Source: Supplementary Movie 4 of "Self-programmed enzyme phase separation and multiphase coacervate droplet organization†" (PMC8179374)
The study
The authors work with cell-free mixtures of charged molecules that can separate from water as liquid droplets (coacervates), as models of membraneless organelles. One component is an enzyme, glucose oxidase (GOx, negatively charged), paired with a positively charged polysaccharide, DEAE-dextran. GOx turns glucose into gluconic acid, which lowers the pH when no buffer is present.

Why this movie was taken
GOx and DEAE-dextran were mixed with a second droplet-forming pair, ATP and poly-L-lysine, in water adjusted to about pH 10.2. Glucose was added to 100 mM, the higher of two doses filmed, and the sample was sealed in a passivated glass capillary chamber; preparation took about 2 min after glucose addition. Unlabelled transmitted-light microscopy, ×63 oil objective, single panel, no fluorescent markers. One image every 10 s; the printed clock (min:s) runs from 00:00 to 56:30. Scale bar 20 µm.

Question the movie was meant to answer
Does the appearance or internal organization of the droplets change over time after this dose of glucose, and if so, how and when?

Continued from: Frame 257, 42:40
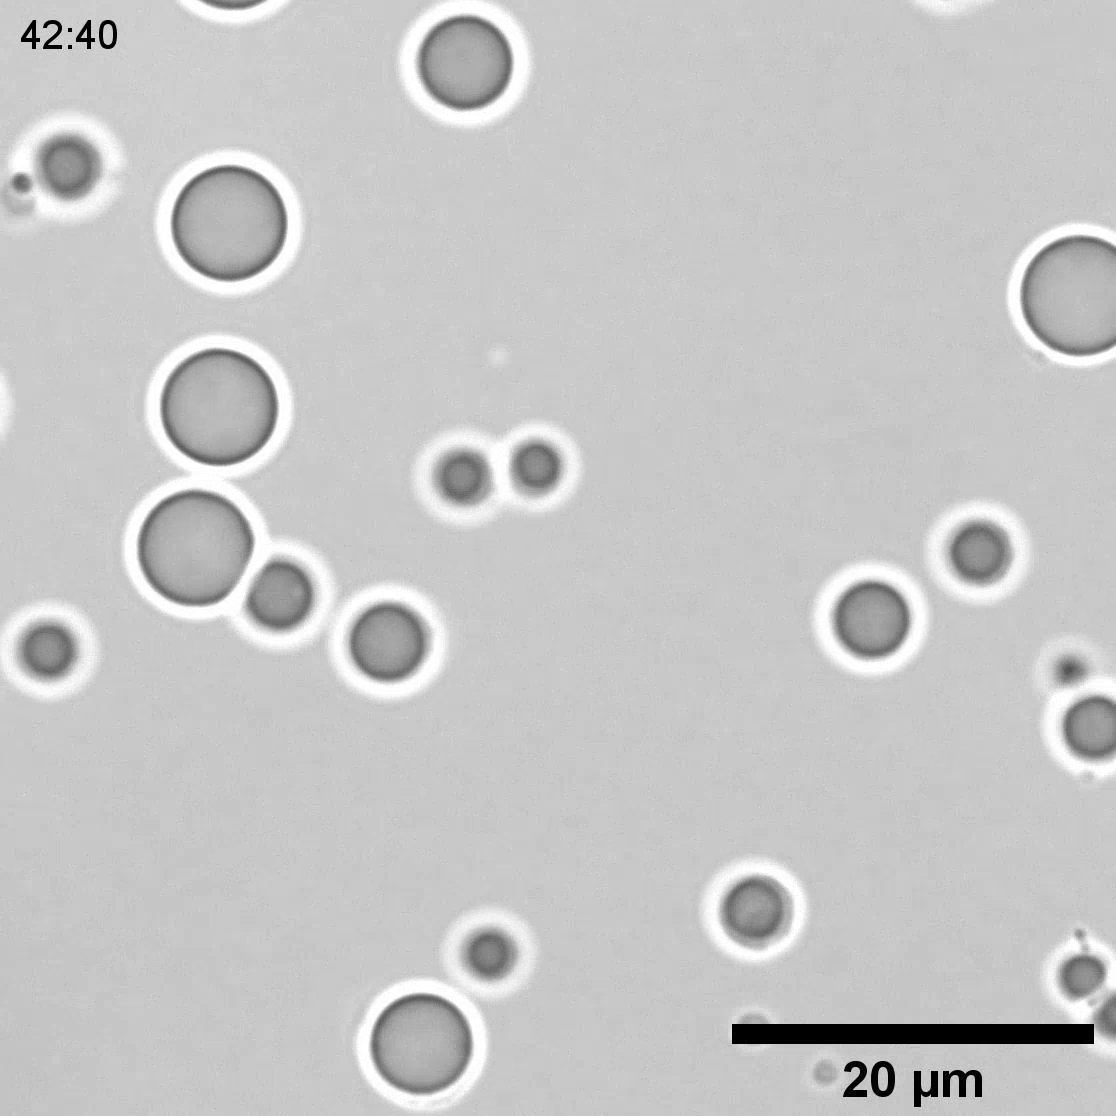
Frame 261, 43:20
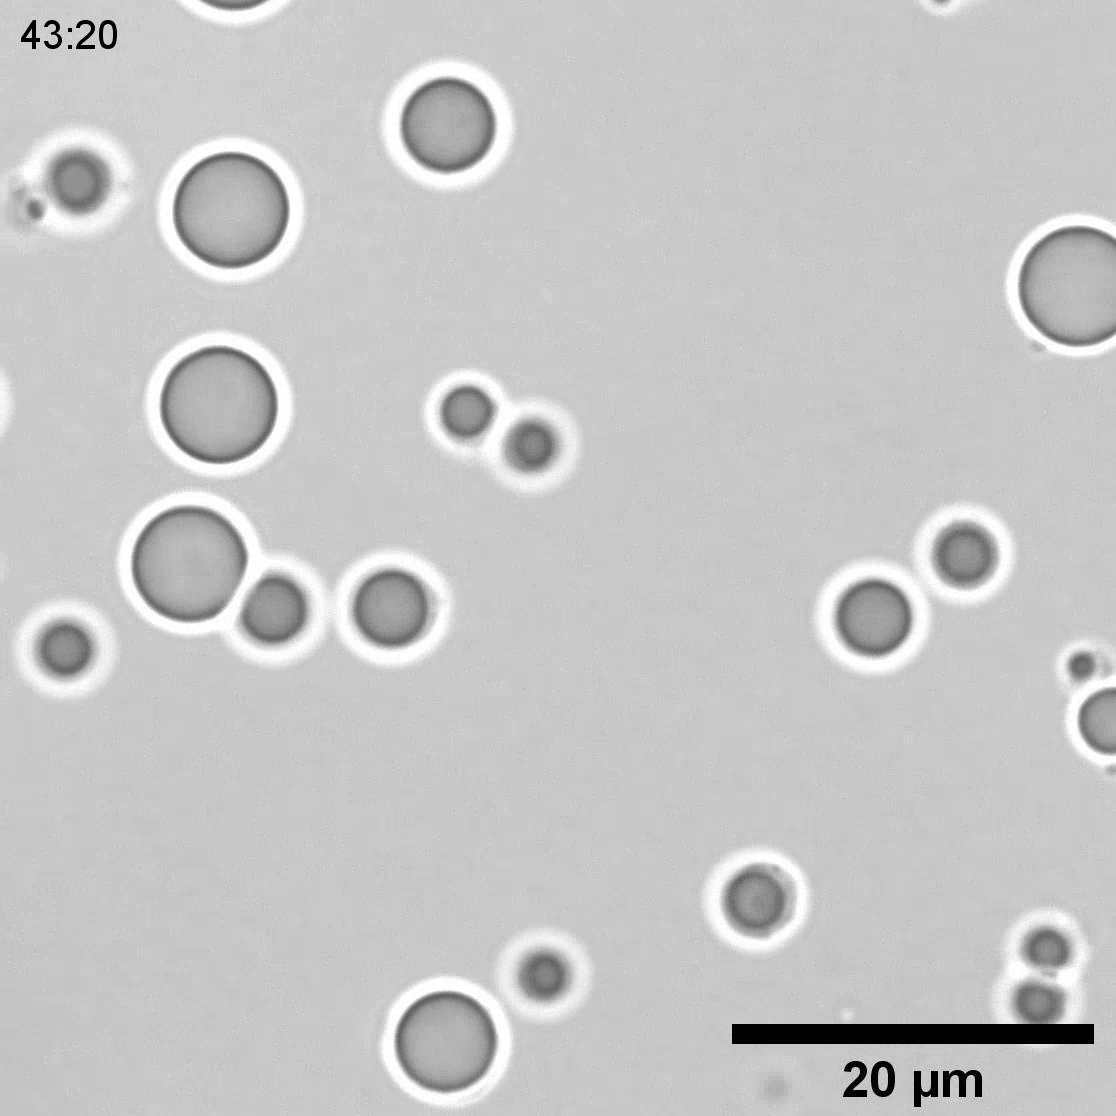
The condensed phase stays a single stable liquid: the droplets keep their size, no fluid shell returns, and nothing fuses.

Lasting association now looks less rare than I suggested. The original lower-left pair keeps its spacing and flattened contact, while the two small central droplets also hold a centre-to-centre distance of about 4 µm as they turn and travel together. Weak adhesion or shared flow could explain this, and defocus hides whether they truly touch. Other encounters remain brief: the two large stacked droplets approach to about 1 µm, then separate, and the lower small droplet meets its large neighbour around 43:00 and leaves by 43:10.

The mid-sized droplet shows a small pale rim patch at 42:50 and again at 43:20, and the lower-right droplet's fringe is clear with a dark grain. Similar residue on several droplets fits sticky GOx-rich precipitate collecting at their surfaces, but leftover shell liquid is possible and composition is unknown.

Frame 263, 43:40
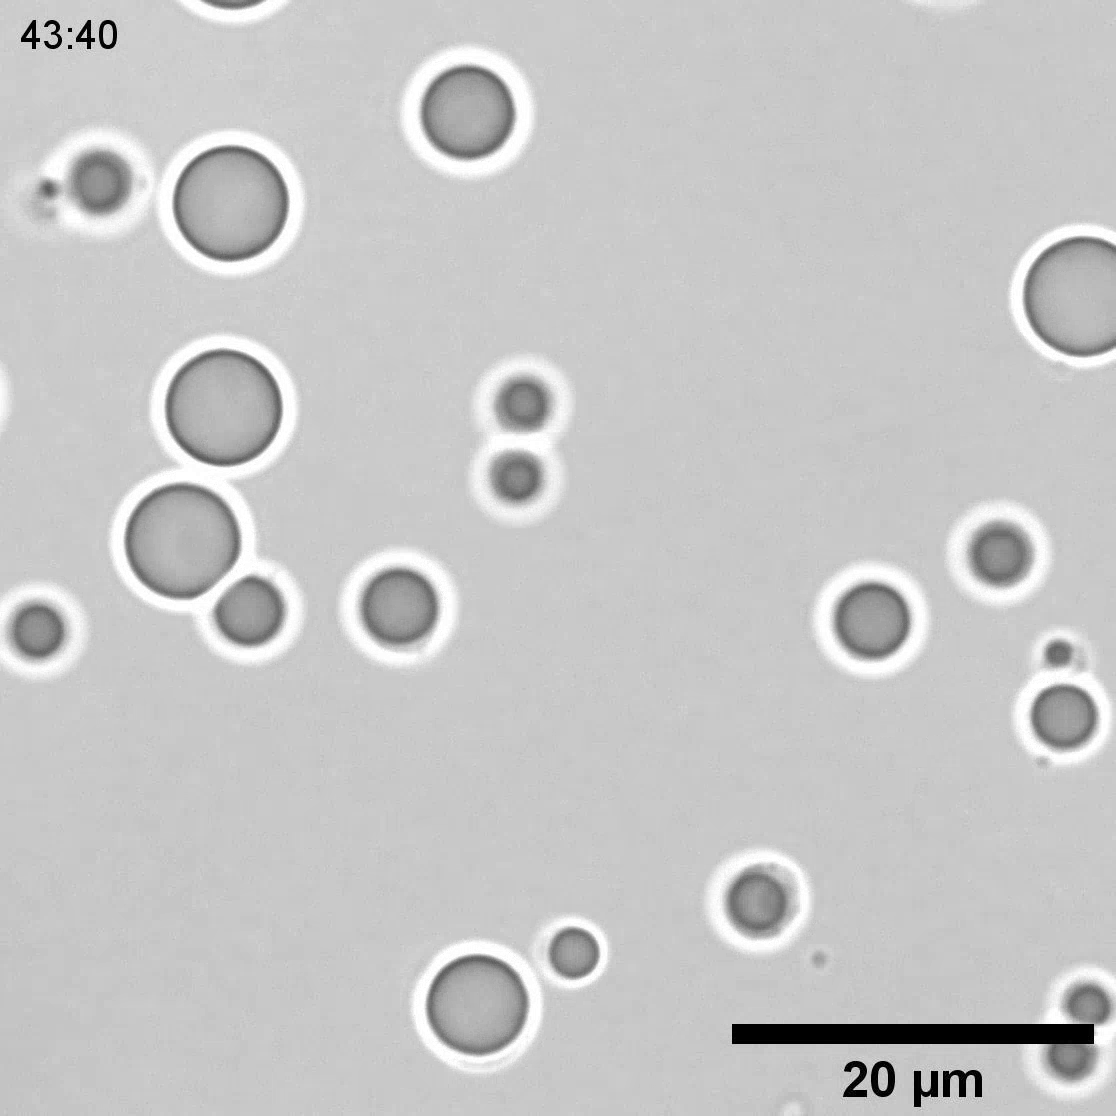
The condensed phase stays a single stable liquid, with unchanged droplet sizes, no returning shell and no fusion. What these 20 s add is stronger evidence for lasting association. The two small central droplets turn by roughly 65° and drift over 1 µm while keeping their centres about 4 µm apart. The lower-left pair also pivots at constant spacing, its flattened contact turning with it. Shared flow alone would be less likely to preserve spacing through such rotation, so weak adhesion across a mobile film becomes more plausible.

Two small droplets near the lower right also travel together, with fine material between them at 43:20. Sticky residue, perhaps GOx-rich, could bridge some pairs, but no such material is clear in the central pair.

Other neighbours remain free: the mid-sized droplet moves farther from the lower-left pair, while the two large stacked droplets approach again to about 1 µm. The upper-left cluster and the granular fringe stay attached, so the residue neither dissolves nor spreads into a visible coat.

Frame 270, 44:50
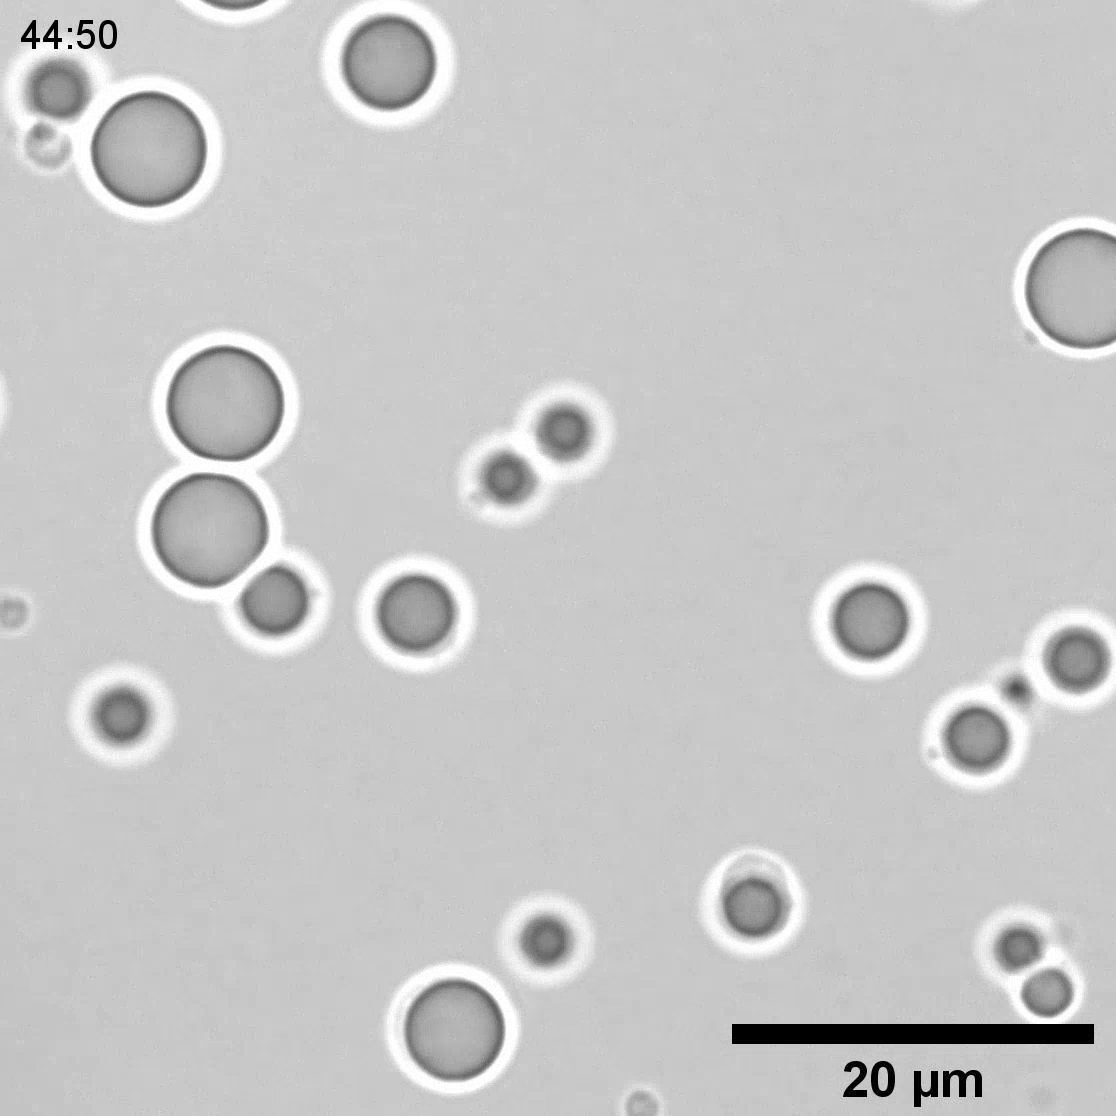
The single remaining liquid holds its droplet sizes and nothing fuses, but residue from the lost shell now looks more fluid-like. On the lower-right droplet, the granular fringe turns into a smooth-edged pale cap about 1 µm thick by 44:50, and the pale part of the upper-left cluster looks rounded beside its dark grain. These may be small remnants of GOx-rich liquid or gel, with precipitate in them; rotation into profile explains the change better than renewed shell growth.

The two large stacked droplets close to near contact at 44:20 to 44:30, with flattened facing edges, then become round again as they separate to about 0.7 µm. Flattening therefore accompanies brief contact too, so it is weaker evidence of adhesion than I suggested; overlapping halos or temporary deformation could cause it.

The small central pair turns again at constant spacing of about 4 µm. A speck now shows on its lower droplet, but on the side away from its partner, so it does not visibly bridge them.

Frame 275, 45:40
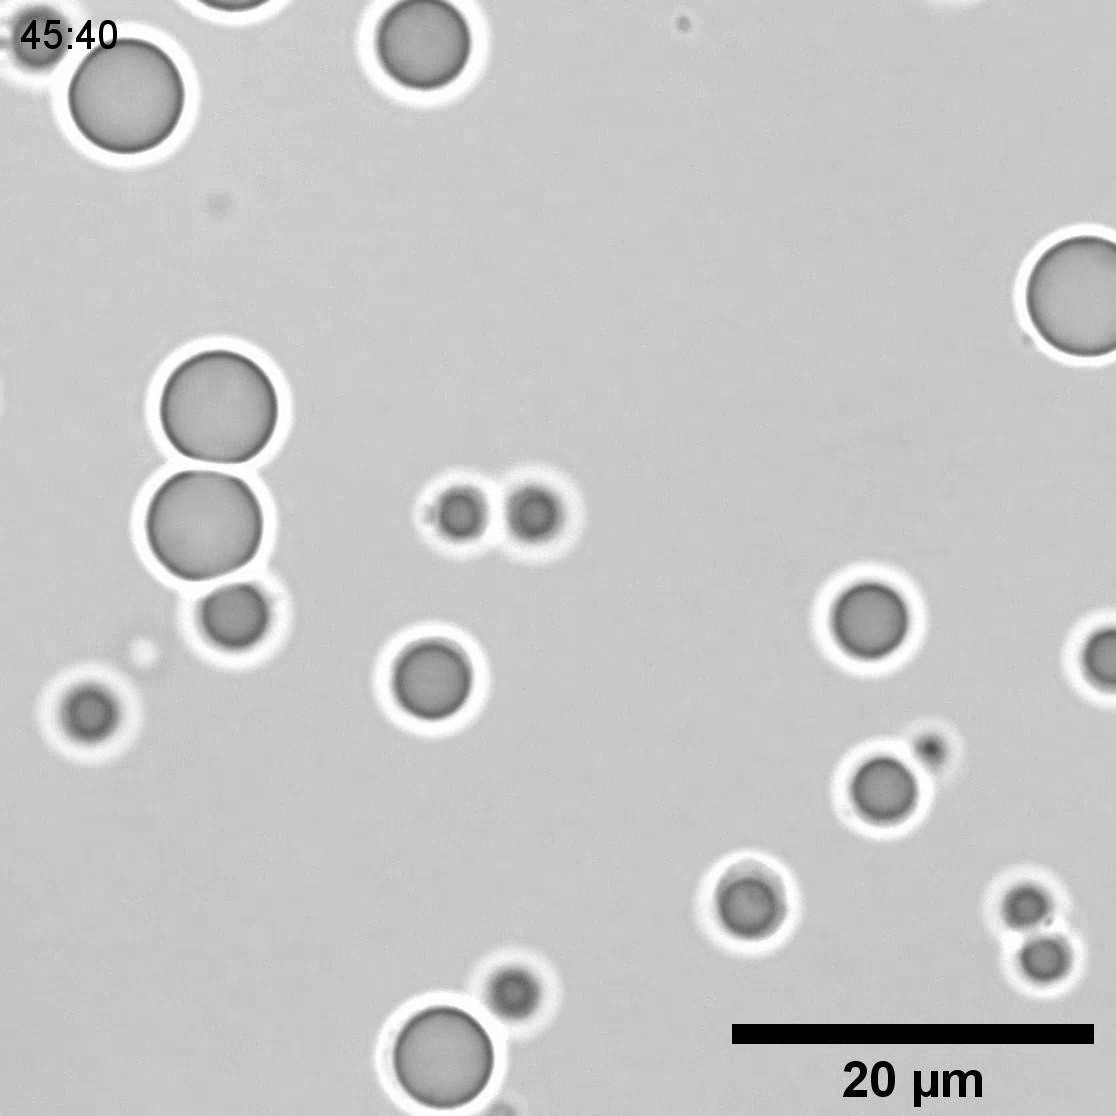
The condensed phase stays a single stable liquid, with unchanged droplet sizes, no returning shell and no fusion. The small central pair now gives better evidence of real attachment. It turns by about 40° and drifts almost 4 µm at a constant spacing of about 4.1 µm, while the speck on one droplet stays opposite the partner. The pair thus seems to turn as one body, which favours adhesion with little slip over shared flow, though the speck is near the resolution limit. The lower-left pair also pivots, by about 30°, without separating.

Near the lower right, a dark grain travels about 6 µm with one droplet and leaves another behind, so it is probably bound to it. It could be residue, possibly GOx-rich, or a very small droplet lying out of focus.

The two large stacked droplets close again to near contact by 45:40. The lower one's facing edge looks flattened while a gap is still visible, supporting an optical contribution. The pale cap on the lower-right droplet is granular again, consistent with rotation rather than growth or dissolution.

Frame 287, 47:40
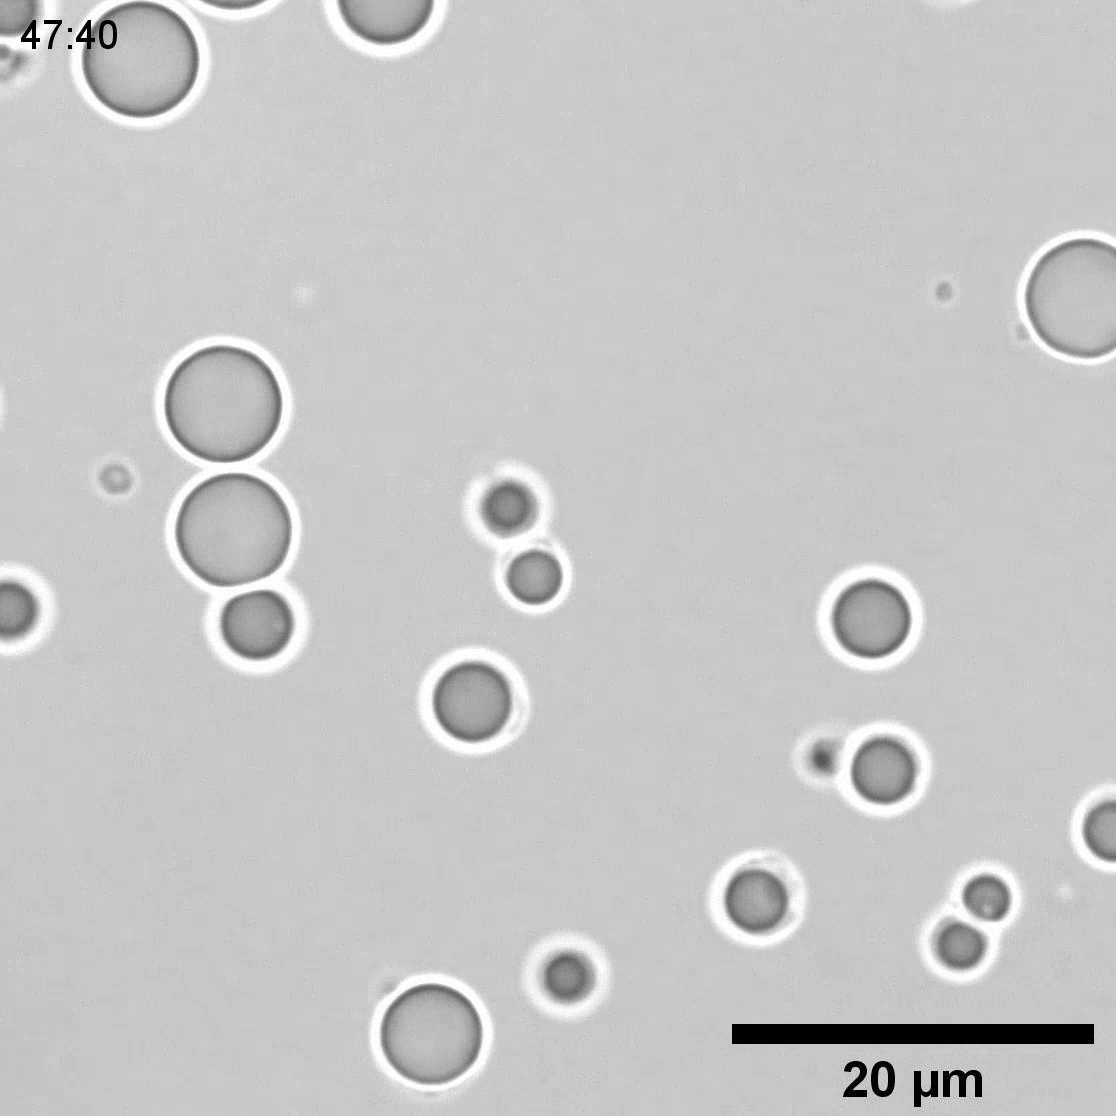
The condensed phase remains a single stable liquid: droplet sizes hold (the largest about 6.4 µm), nothing fuses and no shell returns. The residue now behaves clearly like something bound to droplet surfaces. Near the lower right, the dark grain swings roughly 125° around its droplet at a nearly constant 3.5 µm from the droplet's centre, so it stays tethered while its attachment point, or the whole body, turns.

The small central pair keeps its 4 µm spacing as it tumbles, and its members come into focus at different times, so it also rotates in depth. By 47:40 fine pale material shows on the lower droplet facing its partner. That revives the possibility of a sticky bridge, which I had not seen here, though projection could place it there. The mid-sized droplet's rim patch and the pale spot in the lower-left pair also reappear, consistent with bodies turning into view.

The two large stacked droplets separate, near each other again and round up, still without adhering.

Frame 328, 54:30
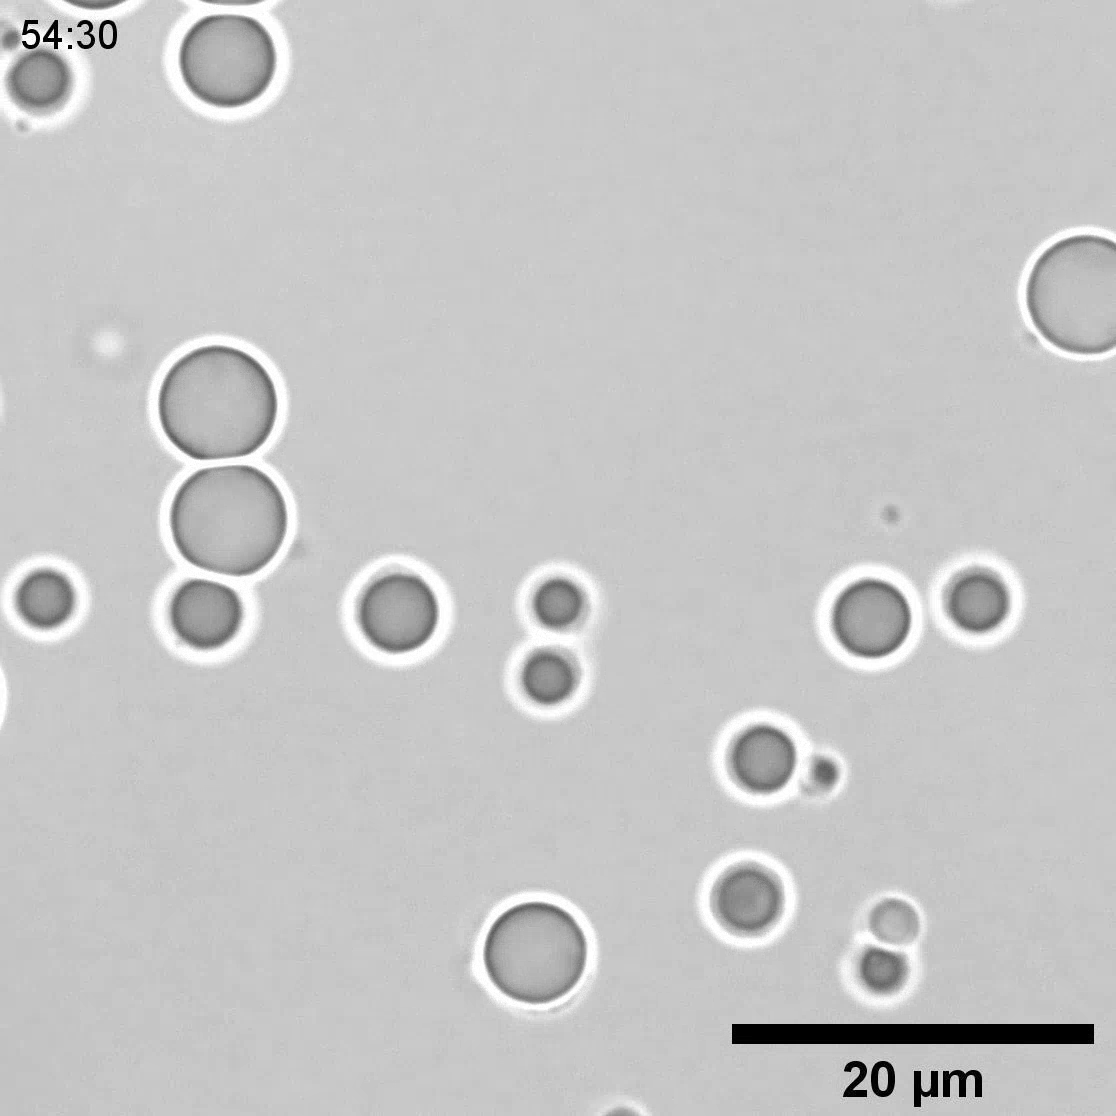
The condensed phase remains a single stable liquid almost 7 minutes on: the largest droplets are still about 6.4 µm across, no shell returns and nothing fuses. The presumed ATP/poly-L-lysine liquid therefore shows no response to any acid still being made.

Attachment again separates from mere encounter. The small central pair tumbles at its constant 4.1 µm spacing, and the lower-left pair keeps its spacing as the smaller droplet swings beneath its partner. The mid-sized droplet instead meets the central pair near 50:00 and the lower-left pair near 52:10, leaving both. The two large stacked droplets press close, separate to about 1 µm, then return with flattened edges.

The dark grain passes to the other side of its droplet at the same 3.4 µm centre distance, confirming its tether. One mid-sized droplet at right barely moves while neighbours drift several micrometres, so it is probably stuck to the glass. The paler member of the lower-right pair probably lies at another depth, because its contrast comes and goes.

